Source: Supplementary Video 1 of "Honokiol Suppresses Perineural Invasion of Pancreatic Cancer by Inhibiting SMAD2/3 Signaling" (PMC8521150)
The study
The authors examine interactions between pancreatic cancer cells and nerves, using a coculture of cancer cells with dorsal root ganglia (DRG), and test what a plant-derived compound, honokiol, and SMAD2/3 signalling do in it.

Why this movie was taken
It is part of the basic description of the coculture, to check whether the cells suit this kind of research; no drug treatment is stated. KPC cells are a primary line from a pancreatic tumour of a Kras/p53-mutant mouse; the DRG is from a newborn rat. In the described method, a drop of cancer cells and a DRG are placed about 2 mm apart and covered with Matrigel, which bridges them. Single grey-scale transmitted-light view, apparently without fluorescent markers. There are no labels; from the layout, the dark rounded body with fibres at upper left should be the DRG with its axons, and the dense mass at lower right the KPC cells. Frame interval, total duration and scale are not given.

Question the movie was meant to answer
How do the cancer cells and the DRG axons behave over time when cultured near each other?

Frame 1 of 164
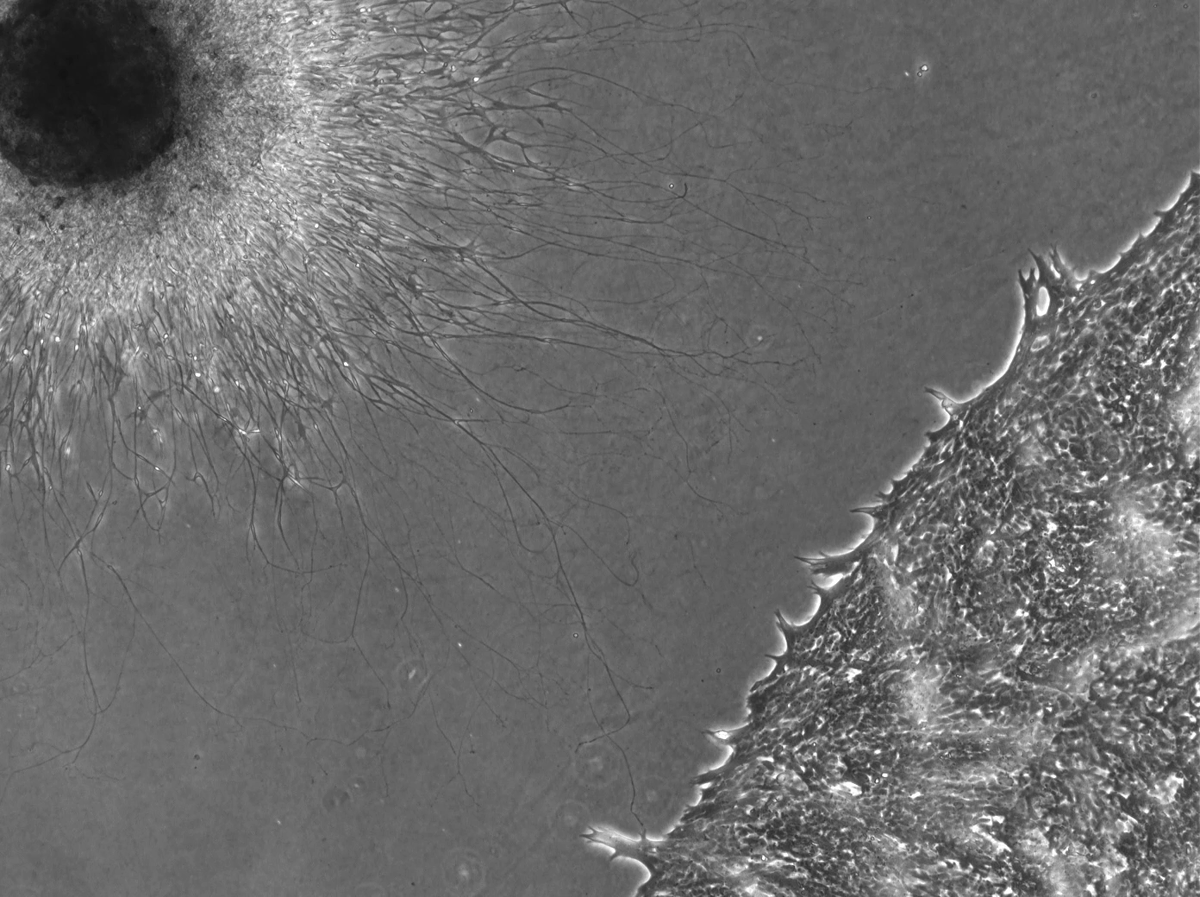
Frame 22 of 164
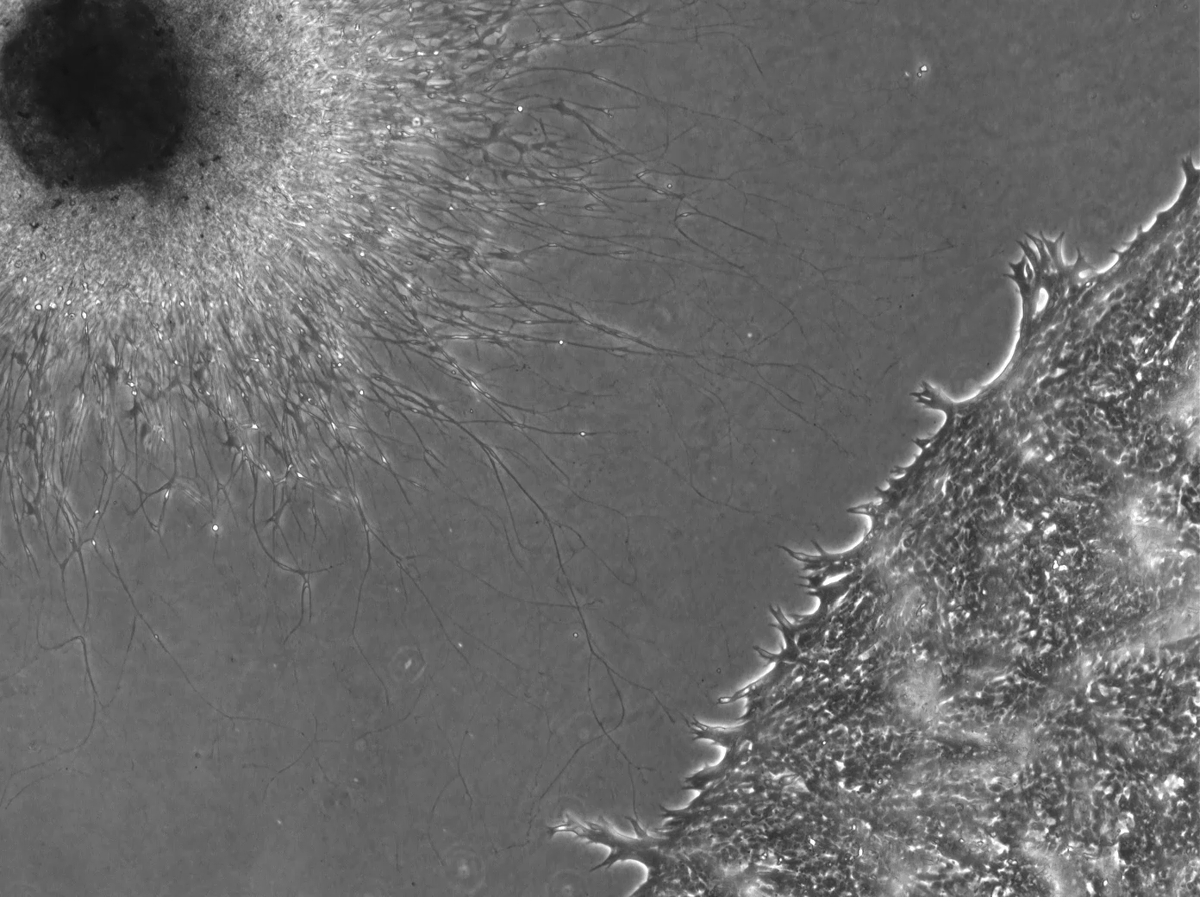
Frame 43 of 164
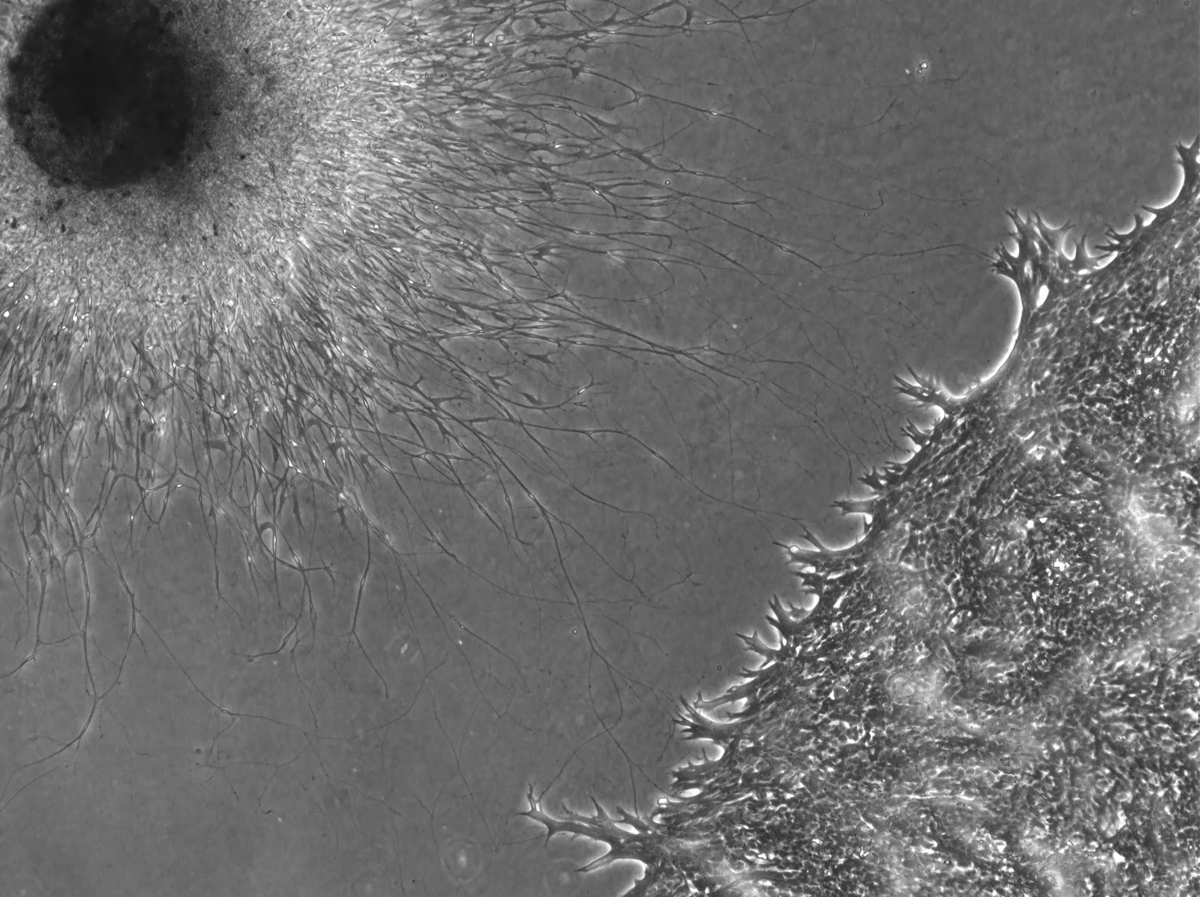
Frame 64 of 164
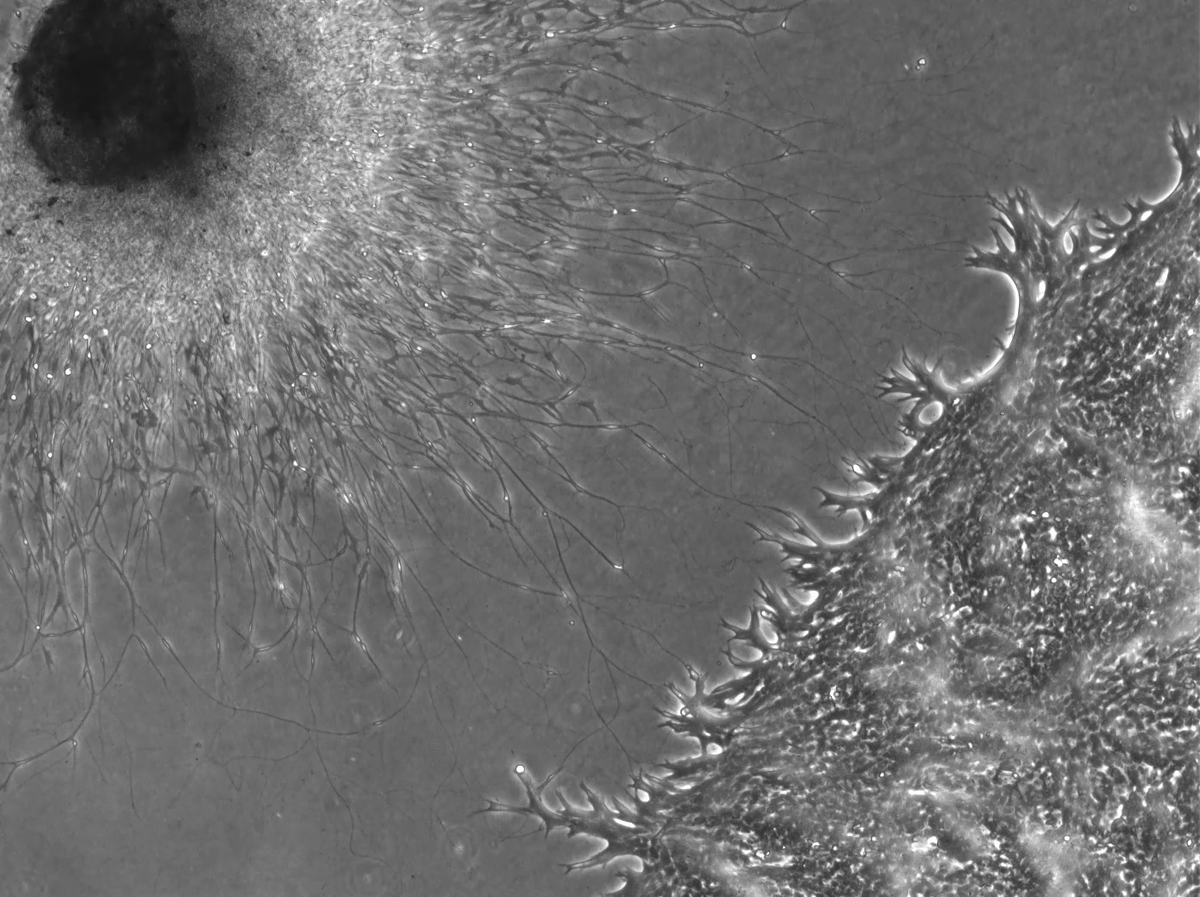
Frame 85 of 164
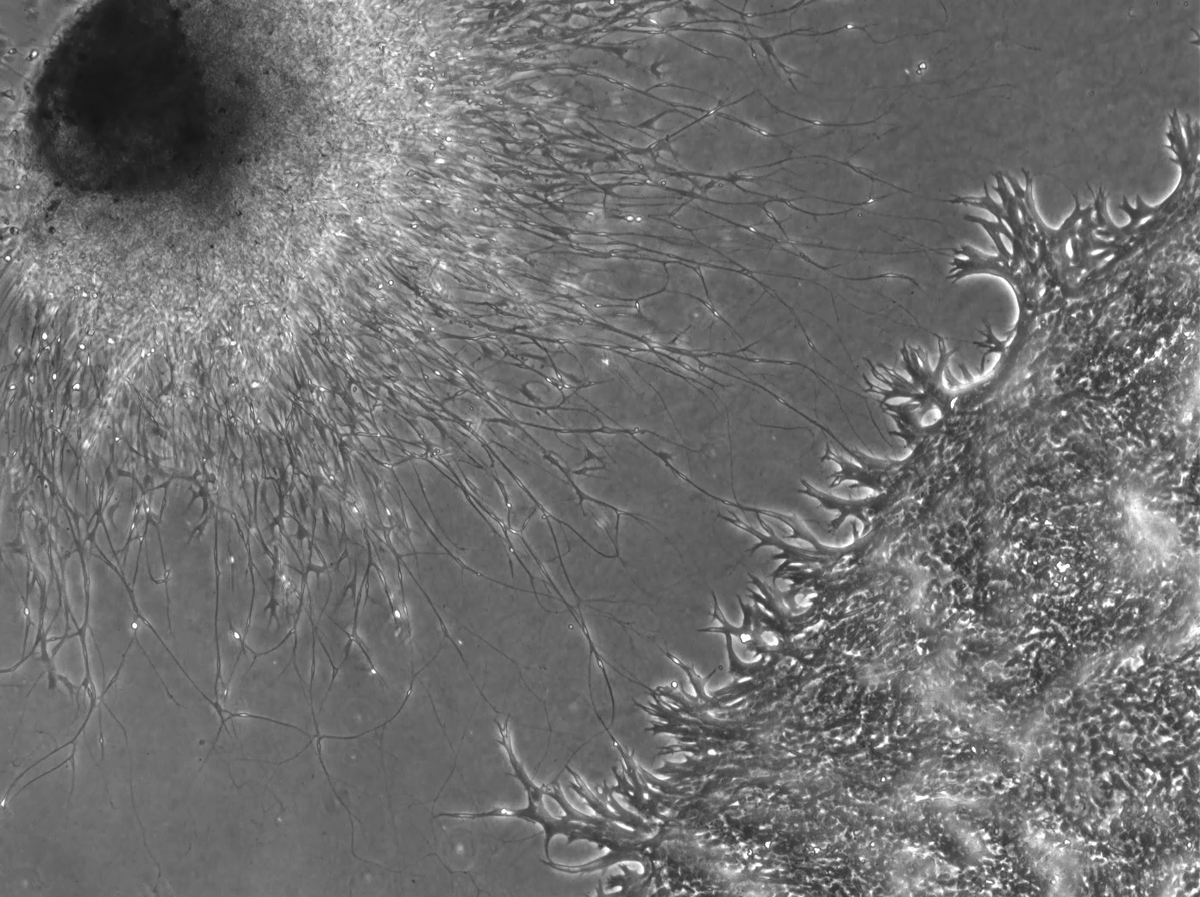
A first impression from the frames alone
The whole ganglion moves toward the tumour at a nearly constant pace, before and after the two sides connect. Seen: the opaque ganglion body moves tumour-ward by about a tenth of its width by frame 43, a fifth by 85, a quarter by 106, a third by 127 and two-fifths by 164. That is close to linear. A bright debris spot in the gap and features in the tumour stay in place, so this is not stage drift or bulk contraction of the gel. The movement starts before any thick bridge exists, and I see no clear acceleration when strands become continuous around frames 106-148. Inference: traction by the ganglion's own asymmetric outgrowth, or weaker attachment at its rear, fits better than the tumour pulling through joined strands. The background describes axons and cancer cells moving, not the ganglion itself. If general, gap closure measured in such cocultures would partly reflect explant movement.

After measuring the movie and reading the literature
Whole nerve cluster slides toward the tumour side
In the one movie available, the whole nerve ganglion slides about a third of its own width toward the side where the tumour lies, while marks in the gel ahead of it are drawn back toward it; what causes the slide was not tested.

Tests that would decide the cause (a ganglion alone, the tumour on the other side, blocking contraction, cutting strands) cannot be run on this file, and there is one ganglion in one movie. What follows separates what is seen from what is inferred.

A ganglion in culture is usually treated as a fixed anchor from which axons grow. Here it is not fixed. After correction for small stage shifts, texture inside the opaque ganglion moves about 65-68 pixels, a little over a third of its width, toward the side where the tumour lies, while two independent in-focus landmarks stay within two pixels. The first reader's central observation holds. The outline exaggerates it, since the body also thins and its rear peels.

Three attached claims need changing. The pace is only roughly constant: 0.38, then 0.22, then about 0.5, then 0.45 pixels per frame; image jumps near frames 44 and 68 could be handling of the dish. There is no clean phase before contact, because a thin neurite reaches the tumour edge in the first frames, although speed does not rise when thick strands join. And gel contraction is not excluded. In the first 43 frames about 527 of 535 faint marks in the gap move toward the ganglion, by about 8 pixels close to it and little near the tumour, as do two of three out-of-focus particles. The debris used as fixed reference is probably on the dish.

The marks' paths converge in the halo just ahead of the body, and behind the body the sheet lets go, leaving bare substrate and stretched strands. My inference, at about even odds, is that cells of the halo, which the paper's staining suggests include S100-positive glia, reel in gel and drag the body forward. Against it: after frame 46 the marks nearest the ganglion no longer move inward, perhaps because neurites fill that zone, and the far-field fade depends on a reference uncertain by about 2 pixels. Passive sliding of an uneven gel drop remains possible.

Whether the tumour sets the direction cannot be told. The path runs 15-20 degrees off the shortest line, and isolated ganglia are known to grow one-sidedly without any target.

The passages read report only cell migration and axon growth, and the indices take the ganglion edge as origin. Tissue masses pulling matrix inward are known. A shifting ganglion is what is left as new: a modest caution for such assays, here about 8% of the gap.

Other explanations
1. Passive retraction or sliding of an uneven gel drop carrying the ganglion: about 22%. For: the gel moves, image jumps at frames 44-45 and 68-69 flank the slow phase. Against: gap marks and body move in opposite directions, and lines converge on the halo. A gel edge out of view could still set direction.
2. Tumour-derived cue biasing outgrowth and so direction: about 15%. For: roughly tumour-ward. Against: 15-20 degrees off the tumour normal; 1 movie; no control.
3. Tumour pulling through joined strands: about 8%. For: thin neurites touch at frame 1, tumour features move 2 px away from the ganglion. Against: gap marks move away from the tumour, no rise in speed with thick bridges.
4. Only cells streaming out and reshaping the dark area: about 4% as sole cause; it contributes to the outline but internal texture moves too.
5. Stage drift or focus change: under 1% (a check landmarks).

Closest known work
Nearest: PMC11078555 (opened, passages). Spheroids and tumour explants pull surrounding collagen toward themselves while cells spread, measured by PIV in bright-field. Same: inward matrix movement around a tissue mass. Left as new: the mass here is a ganglion in Matrigel, and the mass itself shifts sideways.
PMC6728047 (opened, passages): isolated sympathetic and sensory ganglia show one-sided halos with no known tropic signal, core off-centre by up to 33.8% in the examples. Differs: endpoint asymmetry, not tracked movement of the core. It shows that one-sidedness needs no tumour.
PMC7175199 (opened, passages), DRG explants in Matrigel; PMC8809009 (opened, passages), DRG with pancreatic cancer cells; PMC3544851 (opened, passages), DRG with muscle cells: no translocation of the explant in the passages read.
PMC7000531 (not opened, abstract) and PMC2248280 (not opened, listing) are leads only.

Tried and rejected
Exclusion of gel contraction by the first reader: rejected, since the reference debris is in focus and probably on the dish while out-of-focus particles and gap texture move. Dark-mask centroid: rejected as biased. First particle tracking: some wrong coordinates and lost tracks; redone in a check, where the dot at y217,x870 is still lost after about frame 80, though it stays near its place by eye. Loose-threshold blob tracking included marks moving outward up to 62 px, mostly along growing neurites; a stricter score was used in a check, a choice that favours neurite-free marks. Gap movement within 650 px after frame 69: unreliable. Raw unregistered tracking gave conflicting few-pixel drifts (gap -2, tumour +3 px in x), which sets the uncertainty of the small far-field values. Literature searches for a ganglion moving as a whole found none, in a limited index.

